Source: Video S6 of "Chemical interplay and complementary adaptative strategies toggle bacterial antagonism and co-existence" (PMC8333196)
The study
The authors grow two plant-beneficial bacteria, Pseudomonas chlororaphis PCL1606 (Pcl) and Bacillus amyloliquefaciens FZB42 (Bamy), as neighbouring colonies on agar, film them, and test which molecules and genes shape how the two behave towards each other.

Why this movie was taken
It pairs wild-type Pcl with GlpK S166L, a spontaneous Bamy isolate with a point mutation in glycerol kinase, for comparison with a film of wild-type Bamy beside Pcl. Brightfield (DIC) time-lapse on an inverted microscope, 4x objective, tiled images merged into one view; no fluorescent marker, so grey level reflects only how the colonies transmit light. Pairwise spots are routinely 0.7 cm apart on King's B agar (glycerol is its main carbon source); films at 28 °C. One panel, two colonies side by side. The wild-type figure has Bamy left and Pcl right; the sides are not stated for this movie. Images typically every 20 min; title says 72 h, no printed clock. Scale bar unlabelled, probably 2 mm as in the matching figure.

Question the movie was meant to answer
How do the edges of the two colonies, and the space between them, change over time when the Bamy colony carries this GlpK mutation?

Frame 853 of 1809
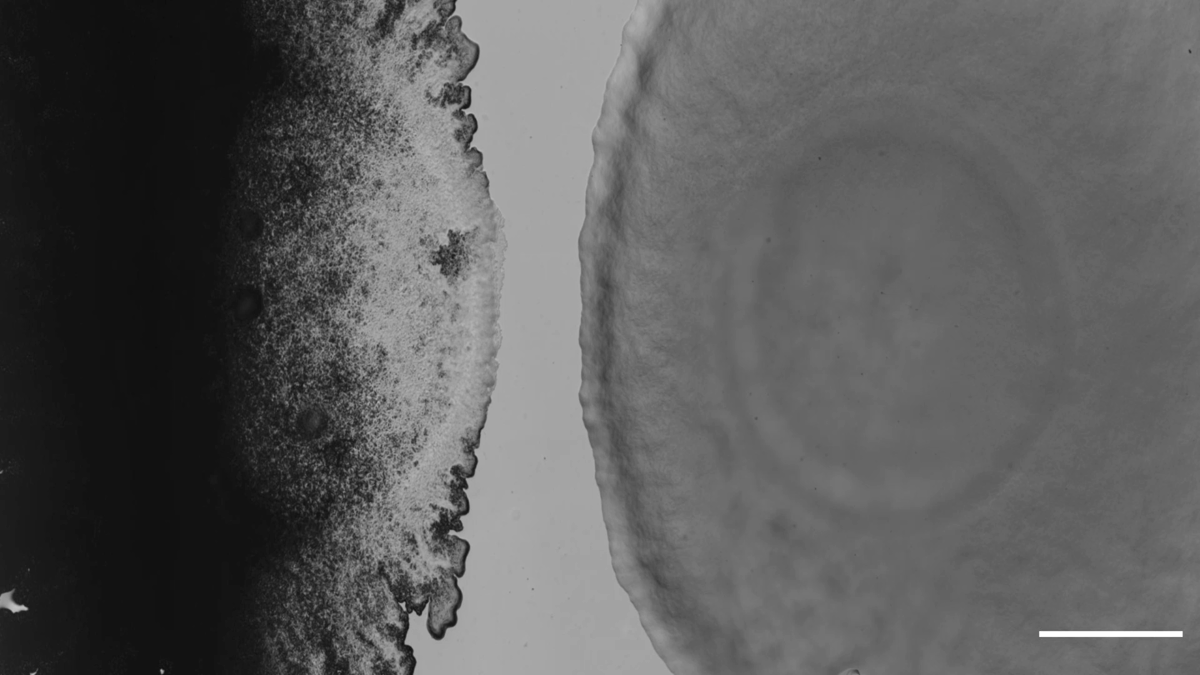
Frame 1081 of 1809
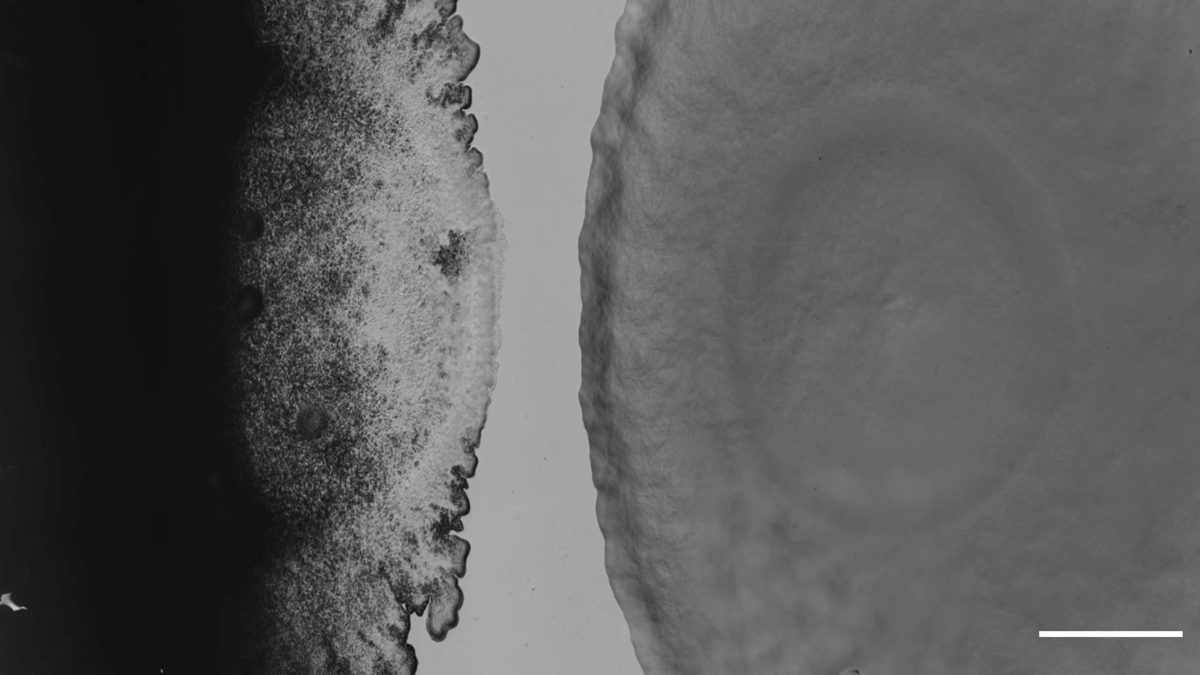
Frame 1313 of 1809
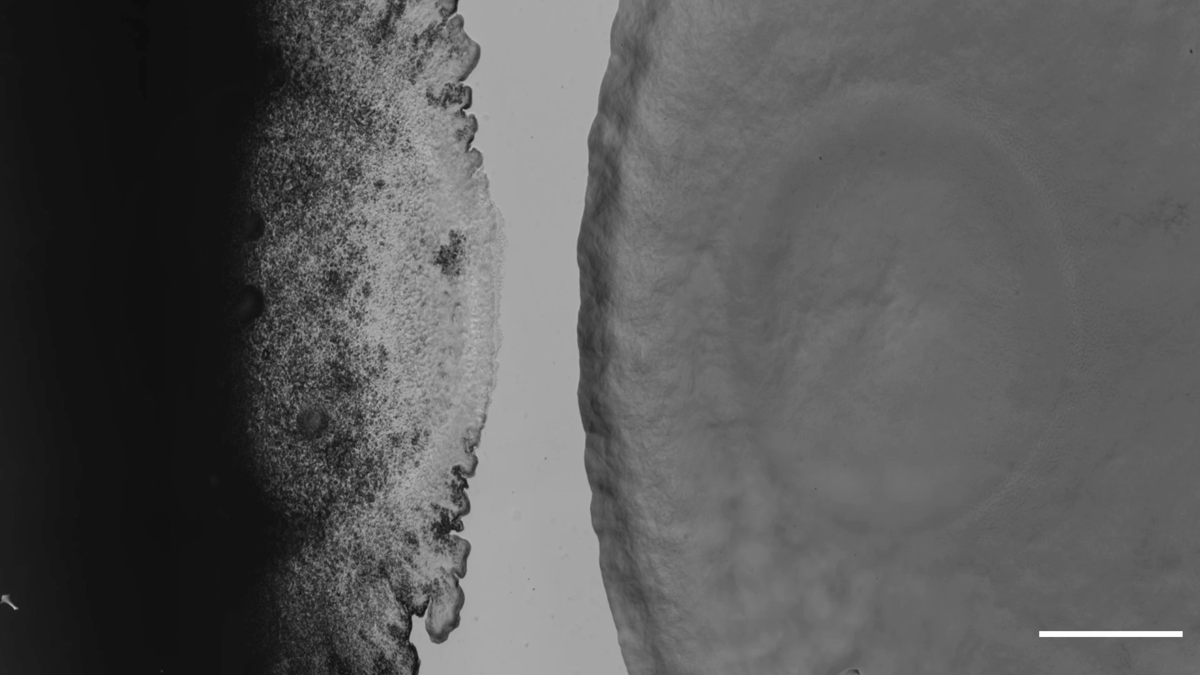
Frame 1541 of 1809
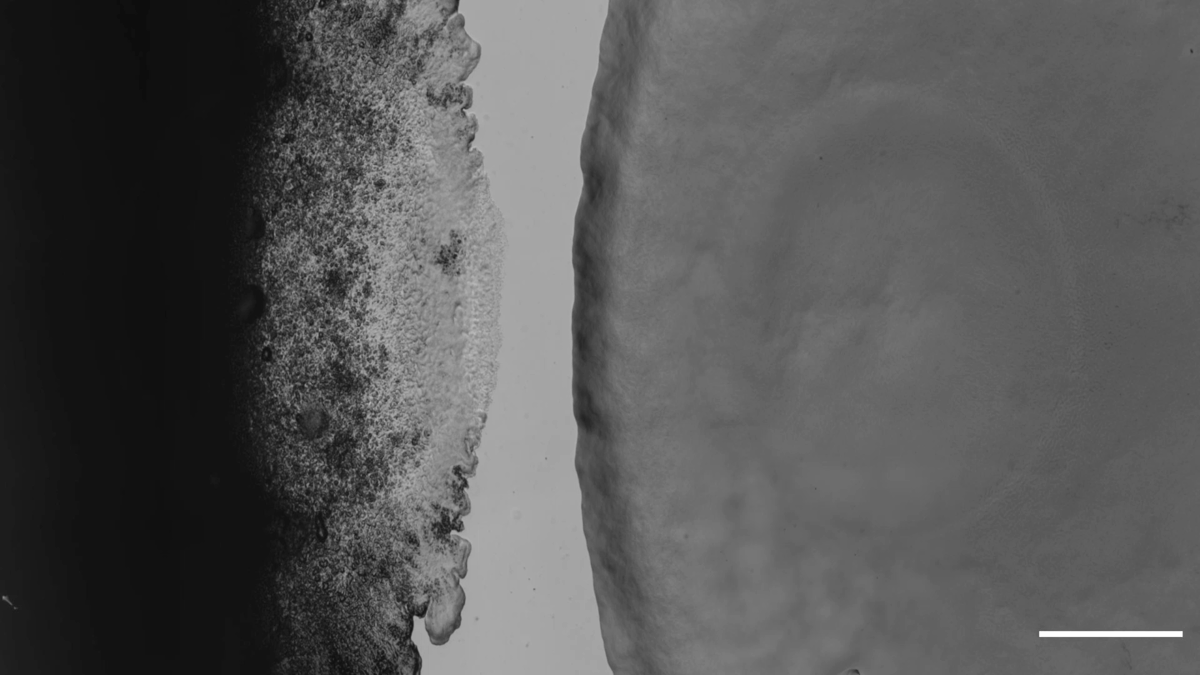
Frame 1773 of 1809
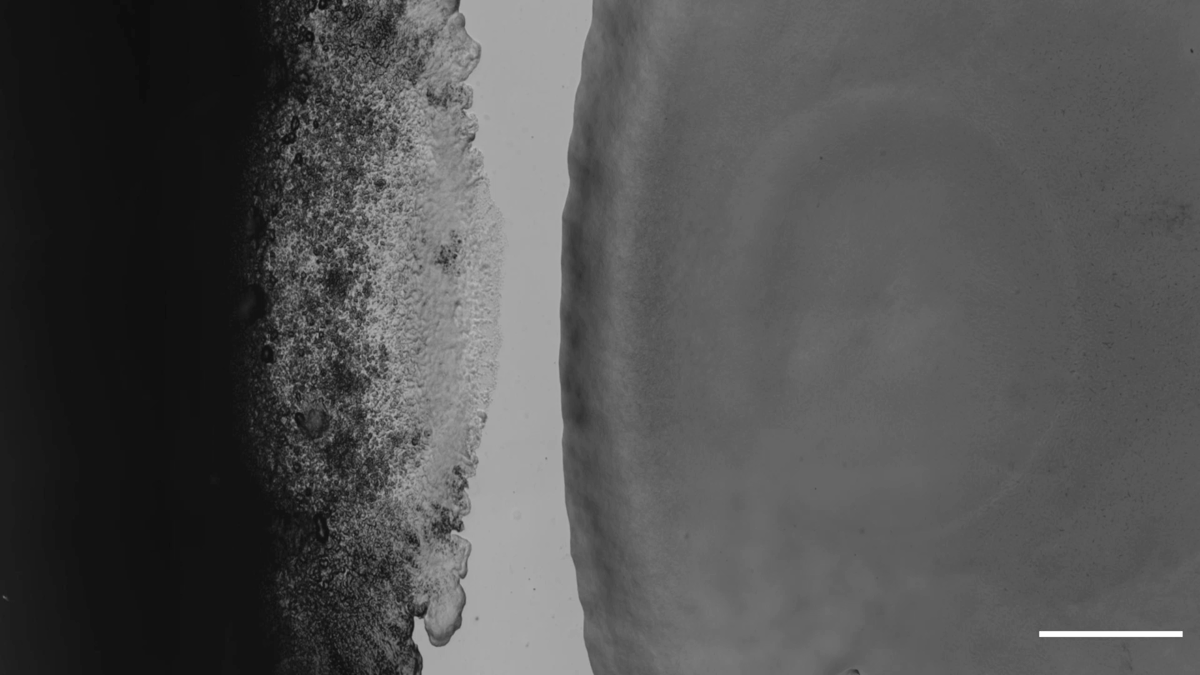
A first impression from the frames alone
Clearing stops and part of the thinned lawn regains opacity while Pcl is still creeping closer. Seen: the clearing front makes little inward progress after about 853-936. From about 1292 the islands on its Pcl side darken and join, and the lower flank fills in, although the gap narrows further. Exposure therefore does not simply follow distance to the living Pcl edge. Inference: Pcl's agent may decay or stop being made, cells may adapt, or nutrients released by lysis may support regrowth. Added matrix or spores could scatter light without growth. Whether S166L is the cause cannot be read from this film alone.

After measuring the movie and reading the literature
Thinned mutant Bacillus lawn slowly darkens again
In one film, a glycerol-kinase mutant Bacillus lawn thinned by a neighbouring Pseudomonas colony stopped thinning after about a day and a half and mostly darkened again; whether this is regrowth is untested, and a supplementary plot in the source paper already shows the edge reversing.

Pseudomonas chlororaphis (Pcl) thins the facing side of a neighbouring Bacillus lawn. In this film the Bacillus carries GlpK S166L. The reader noticed that thinning stalls and opacity partly returns. What would decide the biology (late viability, spore counts, replicate mutant films) cannot be run here, so the change in opacity is seen and its cause is untested.

The change is real in this one film. There are 182 distinct images, about 60 h at 20 min each. Central transmission relative to agar rises to 0.77 near frame 1081 (about 36 h) and falls to 0.63; the lower flank goes from 0.47 to 0.26, with agar level. Of 564 cleared blocks, 465 lose more than 0.03. Contours that had retreated re-advance towards Pcl at 7-17 um/h after 44 h.

Several measurements narrow the claim. Pcl was stationary at 28-36 h, when the turn began, and moved again afterwards, so the reader's "while Pcl creeps closer" fits only the later part. Ninety-nine blocks did not darken. The strip nearest Pcl kept clearing (0.904 to 0.924), and an inner band farther from Pcl hardly darkened (0.423 to 0.403). The darkest pixels did not darken further. Distance alone therefore does not order the response.

The same test finds little reversal with Bacillus lacking this mutation: 1 of 794 blocks in wild type to about 60 h, 29 of 869 to 137 h, and 9 of 690 beside the FusA mutant. The bacillaene-mutant film agrees but lacks steady agar. That is 0 of 3 films against one mutant film, with unmatched block sizes; a link to the mutation is inference.

Regrowth of tolerant survivors is favoured at about even odds. Spores, matrix or a drying, rougher surface remain open: late texture is more refractile, sporulation genes are induced in the mutant, and a relative sporulates heavily on contact with this Pcl.

The source paper goes most of the way. Its text reports no regression of the mutant's second edge after 40 h. Fig S8A plots the first edge going from about -50 to about +10 near 45 h, somewhat later than my turn, without comment in the passages read; the 53 h panel of Fig 5B looks darker than the 34 h panel. The images of Figs S6, S7 and S9 and Figs 2-4 and 6 were not viewed. Left over is the in-place darkening alongside a still-clearing strip. No other opened paper shows it in the passages read, on few searches.

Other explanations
1. Matrix, spores or denser debris scatter light without net growth (about 25%). For: sporulation genes induced in the mutant; heavy sporulation of a relative on contact with this Pcl in LB. Against: would have to fill strongly cleared ground by 0.13-0.2 transmission and move contours about 10 um/h; not excluded.

2. Drying or loss of a liquid film roughens the lawn surface (about 20%). For: refractile late texture, fading rims. Against: outer strip brightens while the interior darkens; S1 and S4 show almost no reversal. Flat agar cannot exclude drying confined to the lawn.

3. Illumination, focus, drift or splicing (under 3%). Agar flat to 0.004; 15-px means little affected by defocus; drift small; regular image cadence.

4. Pcl cells entering the thinned lawn (about 2%). Gap never closes: Pcl edge x557, Bacillus edge x499 at frame 1801.

The reader's causes (agent decays, production stops, adaptation, nutrients from lysis) are all untested. A uniform loss of agent sits badly with the still-clearing outer strip, but that strip could also be drying or flattening.

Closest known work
PMC8333196 (source, opened): nearest. Same reversal of the mutant's edge 1 is plotted in Fig S8A. Left over: in-place darkening of already cleared lawn, its timing map, and the outer strip that keeps clearing.

PMC6478825 (opened): same Pcl with B. subtilis; halo on King's B, and on contact Bacillus CFU unchanged with up to 95% spores. No lysis then regain in passages read.

PMC5180123 (opened): B. cereus with Pseudomonas; inhibition zone and spores at the interacting edge. No recovery in passages read.

PMC13505184 (opened): P. chlororaphis and B. subtilis, morphology and phenazine. No recovery in passages read.

PMC6667613 (abstract only): glpK variants reduce drug efficacy in M. tuberculosis. PMC8902688 (abstract only): lysate can promote or inhibit neighbours.

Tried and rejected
Global illumination change: agar flat. Drift: too small (its 19 px agar value at 1801 is a failed registration because Pcl entered the box). Rim contrast as biomass: rejected, rims fade late. Sorting pixels by starting brightness: regression to the mean, and it ran against simple thickening of the darkest islands. First agar boxes in S1 and S3 were covered by a colony at times; S1 was re-run with distant agar; S3 only on raw grey levels (35 of 1418 blocks above 0.03), weaker. S2 loses illumination after about frame 151, excluded. Cross-movie block sizes were not matched in microns, and the S1 regions differ from those in S6. Loss against distance from Pcl was not fitted; the x280-300 band argues against a simple rule.

